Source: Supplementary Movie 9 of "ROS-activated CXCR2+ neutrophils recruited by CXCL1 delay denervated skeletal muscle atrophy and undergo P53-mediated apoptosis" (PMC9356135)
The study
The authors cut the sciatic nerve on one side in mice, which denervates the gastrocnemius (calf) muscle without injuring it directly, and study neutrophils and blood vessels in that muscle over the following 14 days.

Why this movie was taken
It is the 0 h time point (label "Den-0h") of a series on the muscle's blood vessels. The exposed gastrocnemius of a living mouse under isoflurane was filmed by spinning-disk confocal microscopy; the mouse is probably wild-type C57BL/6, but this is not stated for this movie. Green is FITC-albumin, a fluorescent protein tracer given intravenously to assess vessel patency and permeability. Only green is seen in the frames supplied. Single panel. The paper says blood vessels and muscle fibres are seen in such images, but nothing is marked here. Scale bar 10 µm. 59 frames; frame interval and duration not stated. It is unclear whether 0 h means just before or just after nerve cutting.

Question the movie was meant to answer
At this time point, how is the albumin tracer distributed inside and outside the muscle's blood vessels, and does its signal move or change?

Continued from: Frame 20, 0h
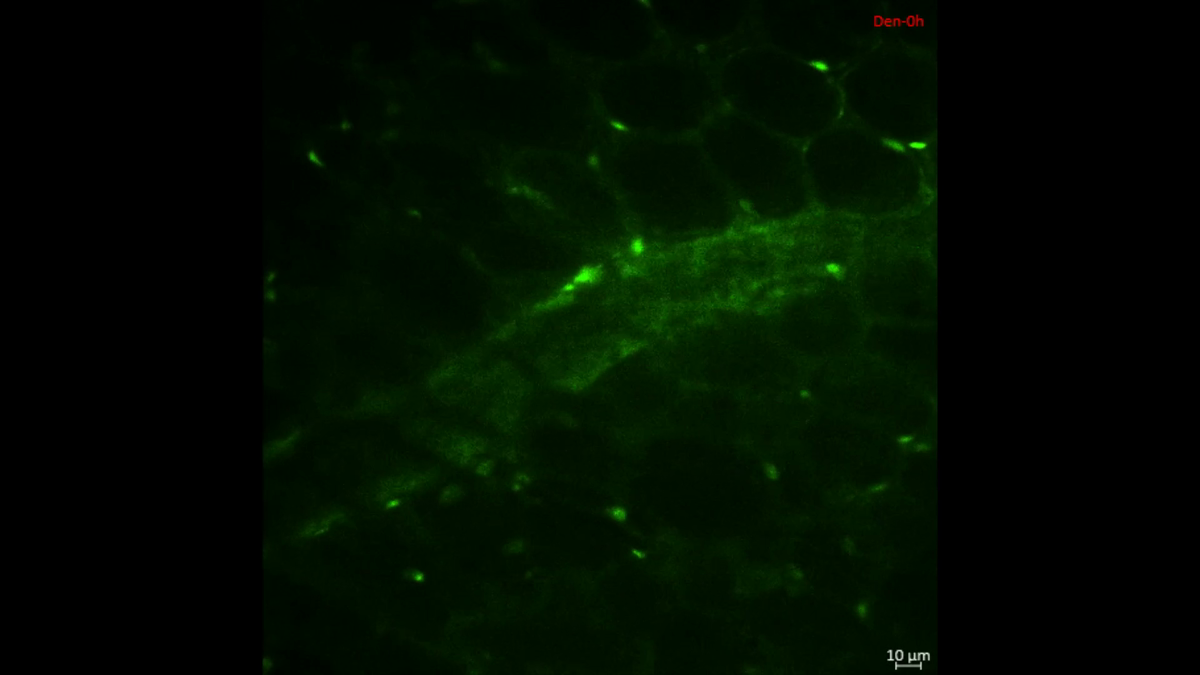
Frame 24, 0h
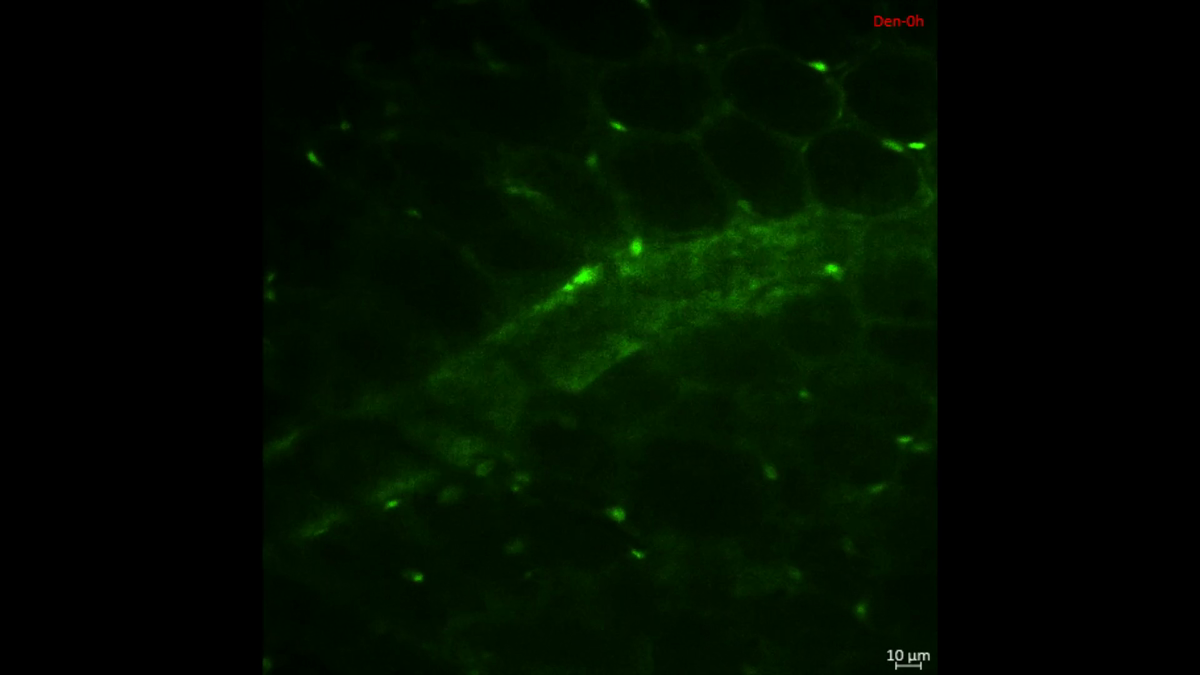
The upstream two-thirds of the probable venule is now filled with plasma-rich blood and reaches the brightest level seen so far. Its downstream part is still dim, with only the first slight recovery along its upper side. The boundary lies near the bright segment on the vessel's edge and barely moves during this interval. A tributary delivering red-cell-rich blood from that point, kept in its own lane by laminar flow, might hold the downstream part dark; no such branch can be resolved.

The bright segment itself changes outline, its lower lobe dimming and narrowing. A cell that excludes albumin lodging beside it could do this, and so could a slight tilt of the segment.

The capillaries keep their albumin and the fibres still exclude it, with no halo or spreading front, so the barrier shows no new leak. The muscle shifts as a block by about 0.4 µm. The oval at the upper edge looks less distinct but keeps nearly the same signal.

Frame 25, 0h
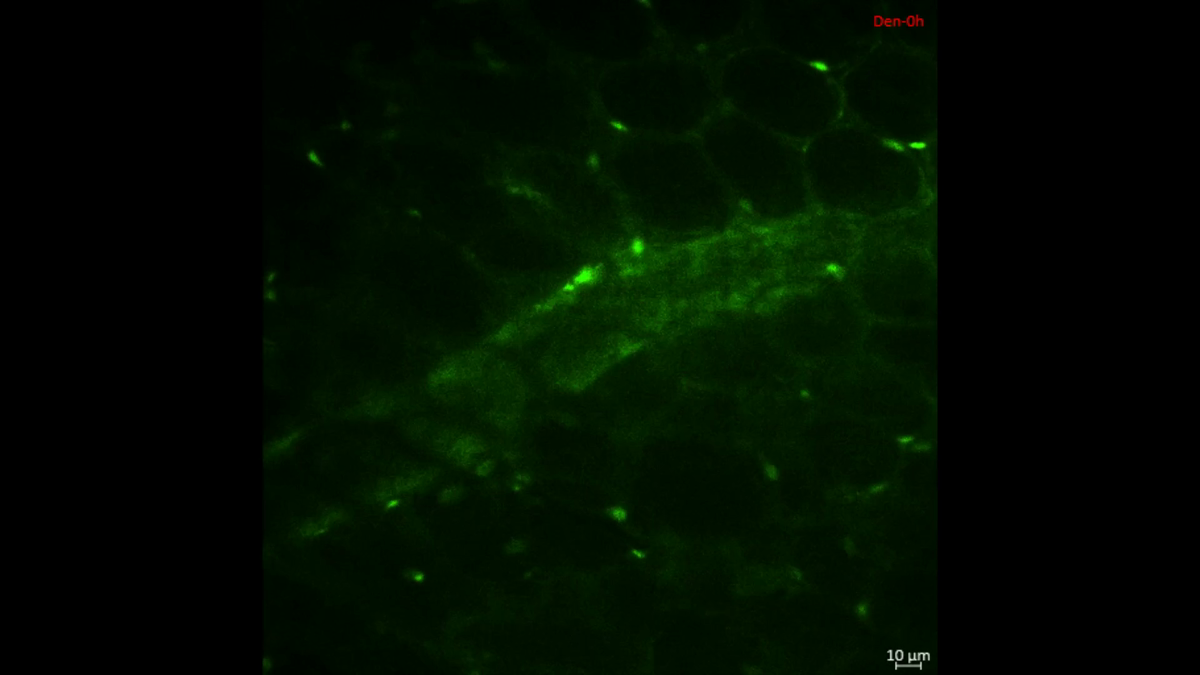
Plasma-rich blood now reaches the tapering end of the probable venule. In one frame step the outer part of the rounded lobe there gains about 28% in signal and the upper lane leading to it about 11%, while the upper side at the far end dims by about 6%. In the core and lower side the streaks match best when moved about 33 µm in the same direction. The signal therefore passes along the vessel from far end to tapering end, which makes the lobe most probably a continuation or branch of the lumen rather than a fold of connective tissue.

Leak would have to appear suddenly in one place and spread beyond the lobe's curved border; nothing outside it brightens. If this is passing plasma, the lobe should fade as the next blood arrives.

The capillaries keep their albumin and the fibres still exclude it, with no halo at any corner, and the muscle shifts by only about 0.3 µm. The lower lobe of the bright segment darkens a little further.

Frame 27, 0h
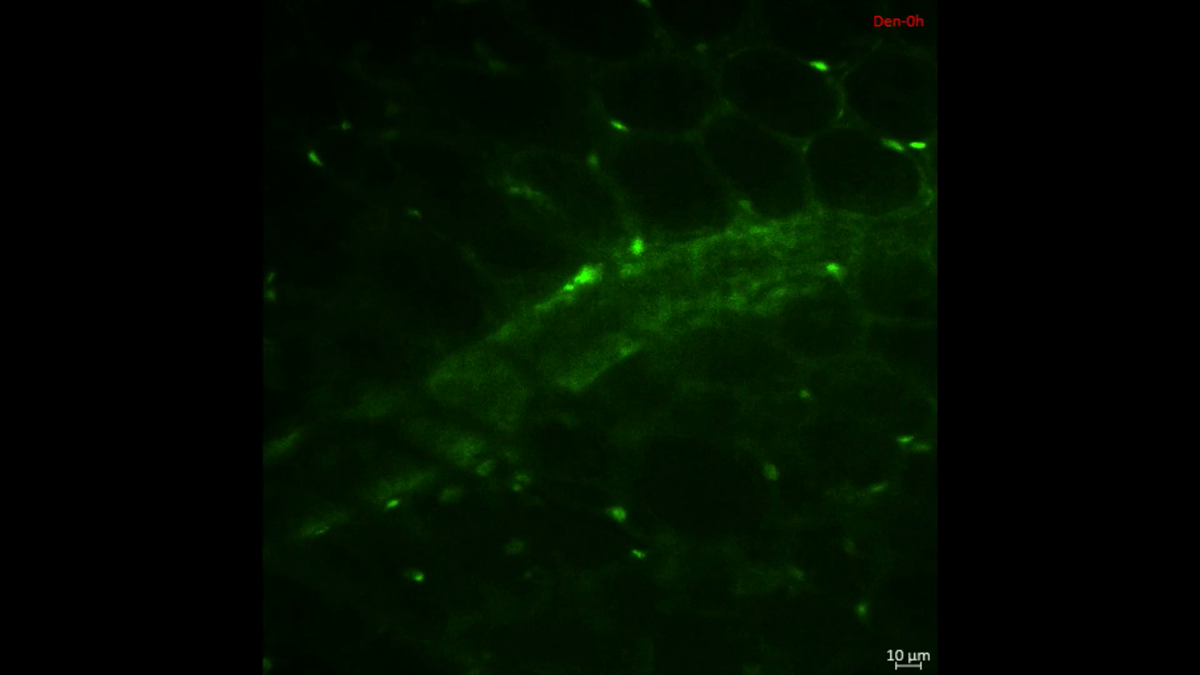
The lobe at the tapering end fades as passing plasma should: its bright outer part loses about 14%, its curved border stays in place, and the tissue around it does not brighten. The streaks in the core and lower side move about 40 µm per frame toward that end, while the muscle itself shifts by less than 0.1 µm. So blood is flowing along the vessel, and breathing motion cannot explain the change. Albumin leaking from the vessel should have kept accumulating outside it.

A dark body of about 6 by 4 µm sits over the lower lobe of the bright segment on the vessel's upper edge and stays put while the streaks run past. Something that excludes albumin, perhaps a blood cell held briefly at the wall, would look like this; nothing here identifies it.

The capillaries keep their albumin and the fibres still exclude it; no profile at a fibre corner gains a halo, empties or refills, so flow in the capillaries remains unproven.

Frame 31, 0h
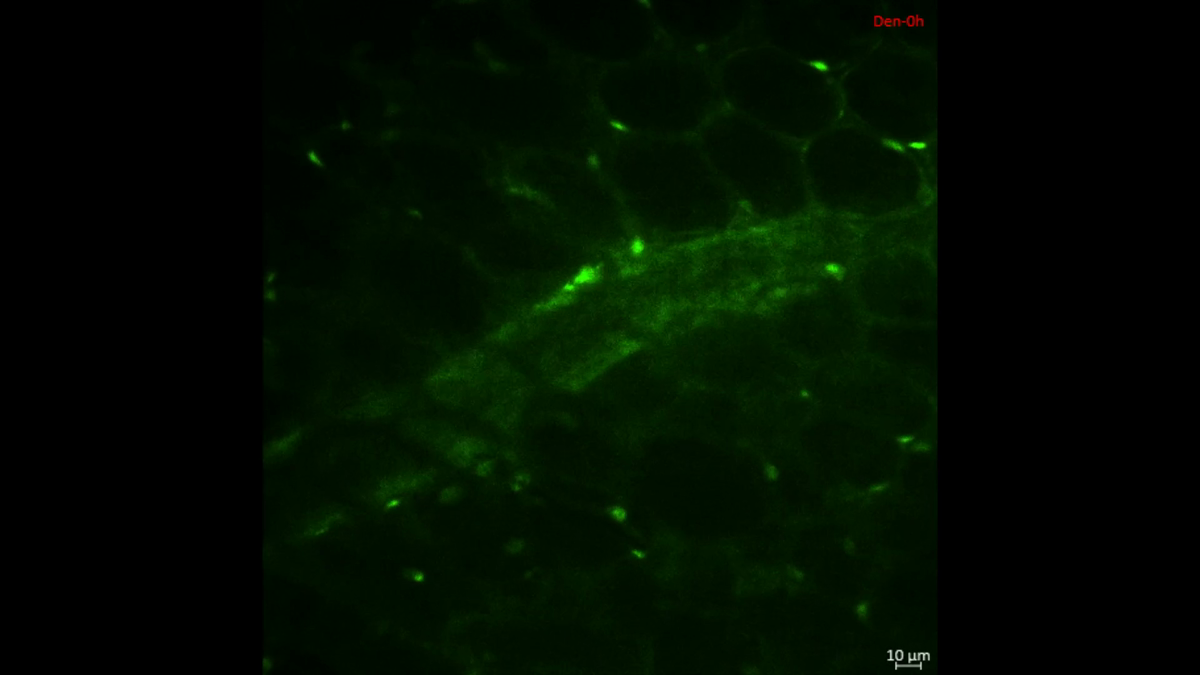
A second plasma-rich stretch passes through the probable venule: the lobe at the tapering end brightens again by about 12% for one frame, then falls back, and the upper side at the far end dims by about 8% as blood poorer in plasma follows. The streaks continue to match movement toward the tapering end. Repeated passage with return to a similar level is what flow predicts and leak does not.

The dark body over the bright segment's lower lobe stays for two more frames, then is gone within one step, and the lobe regains its former brightness. Such an abrupt release fits a tracer-excluding cell that had been held briefly at the wall better than a slow tilt, but it cannot be identified.

The capillaries keep their albumin and the fibres still exclude it. Profiles at the fibre corners shift together by about 0.4 µm and return, probably with breathing. The small oval at the upper edge sits above two faint legs, as a capillary at the corner between two fibres might; a stationary tracer-laden cell remains possible.

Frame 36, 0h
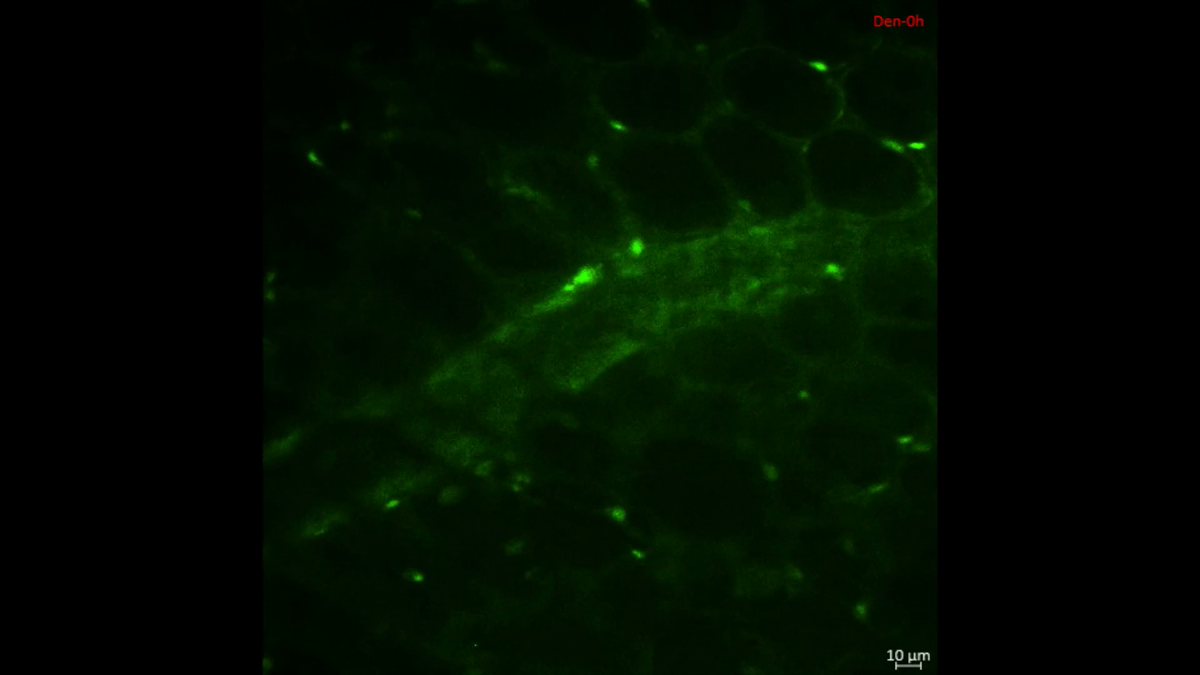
The probable venule still carries blood toward its tapering end: streaks in the core and lower side match best when moved about 40 µm per frame. The mixture changes on the way. The elongated patch beside the rounded fibre brightens for about two frames and falls back behind its straight edge, then the upper side further upstream dims and partly recovers. Short plasma-rich and plasma-poor stretches passing fixed walls explain this order.

The lobe at the tapering end changes little, ending within about 3% of where it started, and its border persists, so this part of the lumen is neither emptying nor accumulating tracer.

The capillaries keep their albumin and the fibres still exclude it. Profiles at the fibre corners hold their brightness without halos, so the barrier again shows no new leak. Their steadiness is compatible with plasma at rest or with red cells passing too fast to be resolved, so capillary flow remains unproven.

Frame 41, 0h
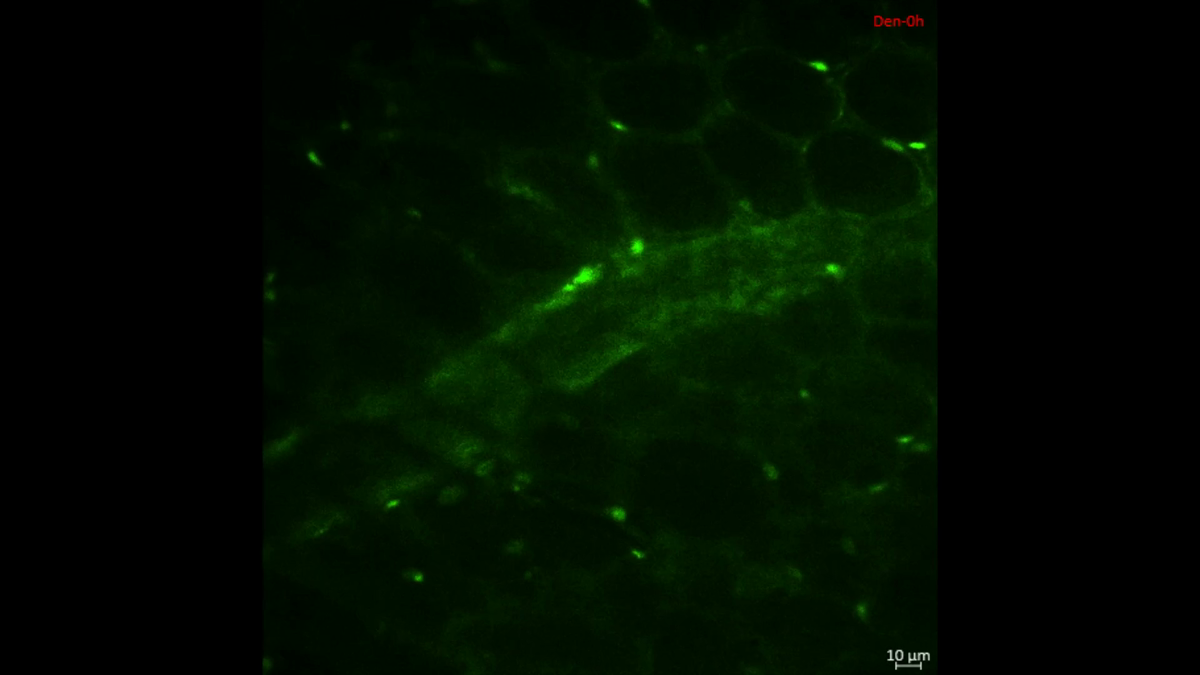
Blood poorer in labelled plasma fills the upstream half of the probable venule: its upper side at the far end and its middle dim by about 6–8%, while the tapering end keeps its signal. The core and lower side again favour movement toward the tapering end, so the dim stretch has probably entered from the far end and not yet reached the other.

The lobe at the tapering end keeps its curved border and brightness, changing by only a few percent. The patch beside the rounded fibre narrows and fills slightly behind the same straight edge, as plasma against a fixed wall would when the neighbouring stream shifts.

The capillaries keep their albumin and the fibres still exclude it; no profile at a fibre corner empties, refills or gains a halo. Loss of signal confined to one part of the vessel cannot be bleaching, which would dim the tissue around it too, and shows no gain outside that would suggest escape. The barrier shows no new leak.

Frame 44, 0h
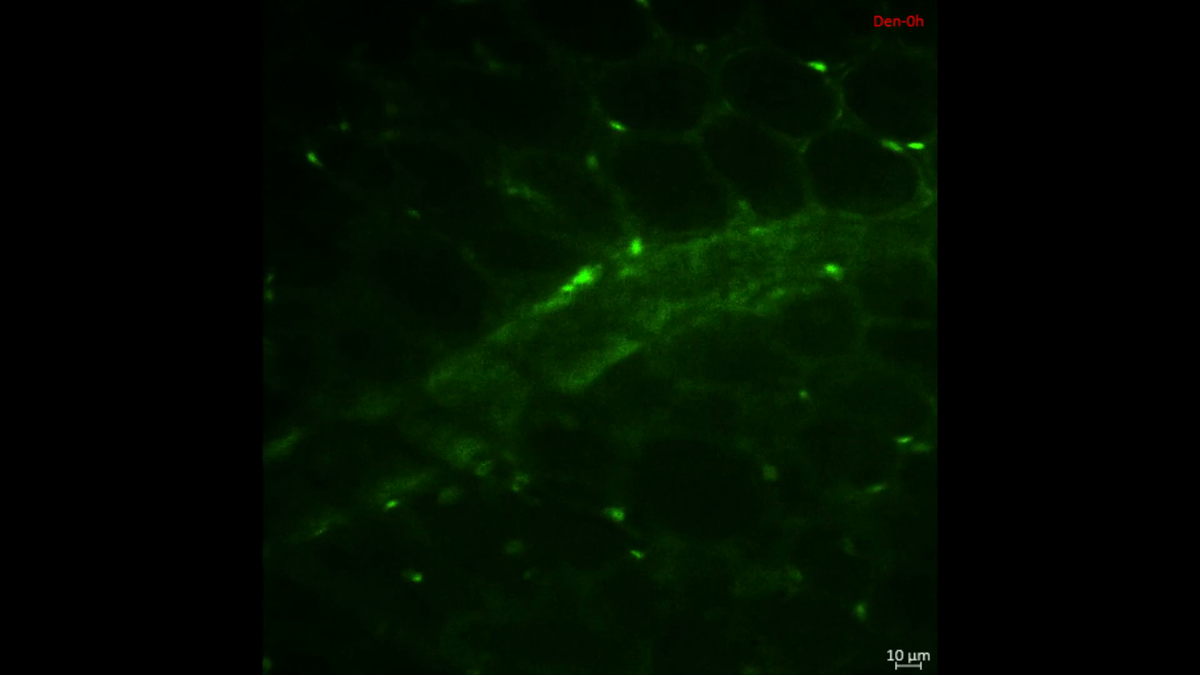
The dim stretch of blood moves down the probable venule: it reaches the tapering end, whose signal dips by several percent, as the middle and the far end recover. A narrow plasma-rich streak runs along the lower side and beside the rounded fibre for a frame or so. In the core and lower side, streaks match strongly when moved about 40 µm per frame toward the tapering end and not in reverse, so this is flow rather than tracer seeping between tissue layers.

One weakly filled capillary beside a large fibre below the vessel dims by about 13% and loses its brighter rim. The muscle shifts as a block by about 0.4 µm in the same step, and endomysial outlines soften slightly. Earlier shifts dimmed this profile too, so an oblique capillary tilting through the plane is the likelier cause, although passing red cells are not excluded.

The other capillaries keep their albumin and the fibres still exclude it, so the barrier again shows no new leak.

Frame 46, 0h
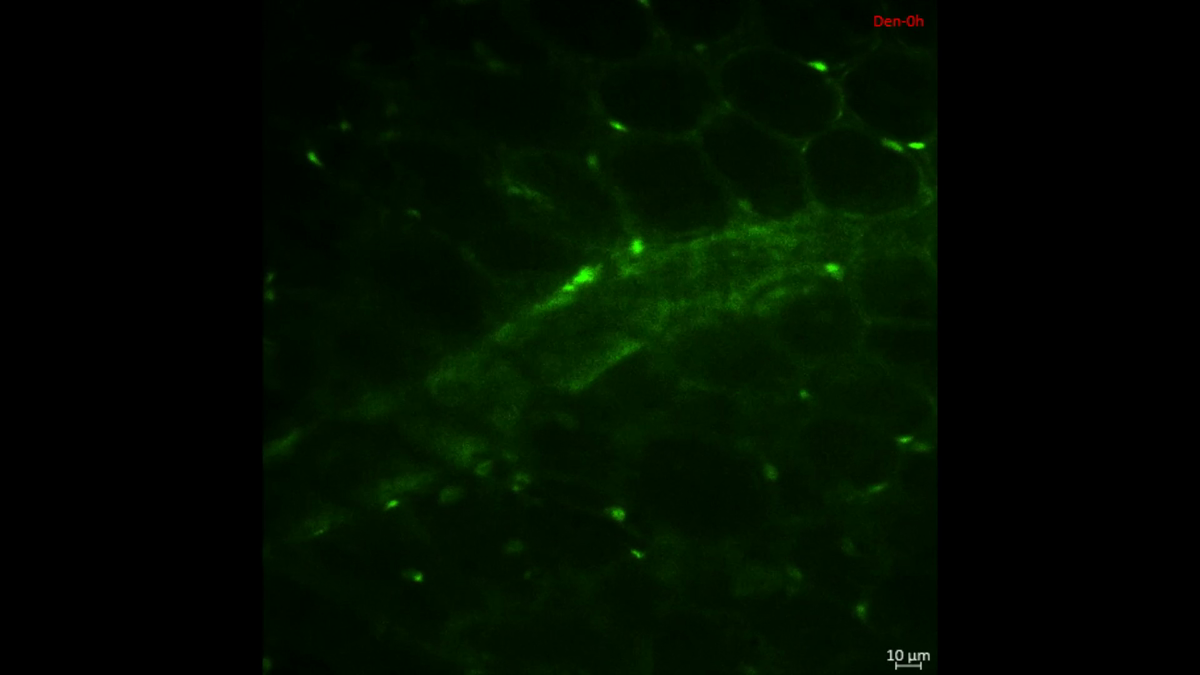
The probable venule refills with labelled plasma from its far end: the upper side there brightens by about 6%, and streaks in the core and lower side match best when moved about 40 µm per frame toward the tapering end. The tapering end changes little, as if the new stretch has not arrived. Near the bright profile, two curved strands stand out around a dark gap. This curved feature has appeared in the same place before, so it is probably relief of the vessel wall or a small structure beside it, seen better as the plasma in front changes.

The weakly filled capillary beside the large fibre below the vessel regains its brighter core without changing position. The muscle moves back by about 0.3 µm and endomysial outlines sharpen in the same steps, which fits an oblique capillary tilting back into the plane.

The capillaries keep their albumin and the fibres still exclude it, with no halo at any fibre corner, so the barrier shows no new leak.

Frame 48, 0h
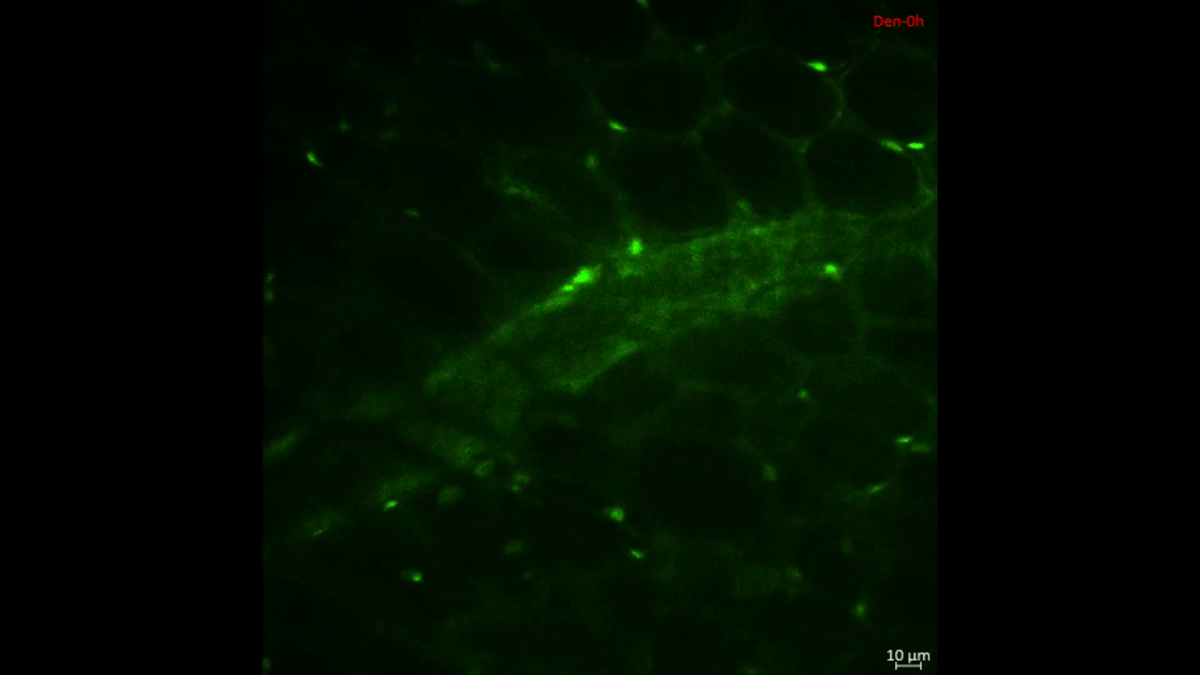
The plasma-rich stretch spreads down the probable venule: its middle gains about 7%, and the upper side matches strongly when moved some 23 µm per frame toward the tapering end, the core and lower side about twice as far. Slower passage along the upper wall than in the core fits laminar flow. The tapering end is not yet brighter. The two curved strands near the far bright profile are partly veiled by a mottled pattern, then one fine strand remains over the dark gap.

The weakly filled capillary beside the large fibre below the vessel dims by about 13% as the muscle shifts by nearly 0.4 µm. It has done so with earlier shifts of this kind, so tilt through the plane is the likelier cause and red cells need not be involved.

The other capillaries keep their albumin and the fibres still exclude it, with no halo at any corner. The extra signal stays between the vessel's borders, so the barrier again shows no new leak.

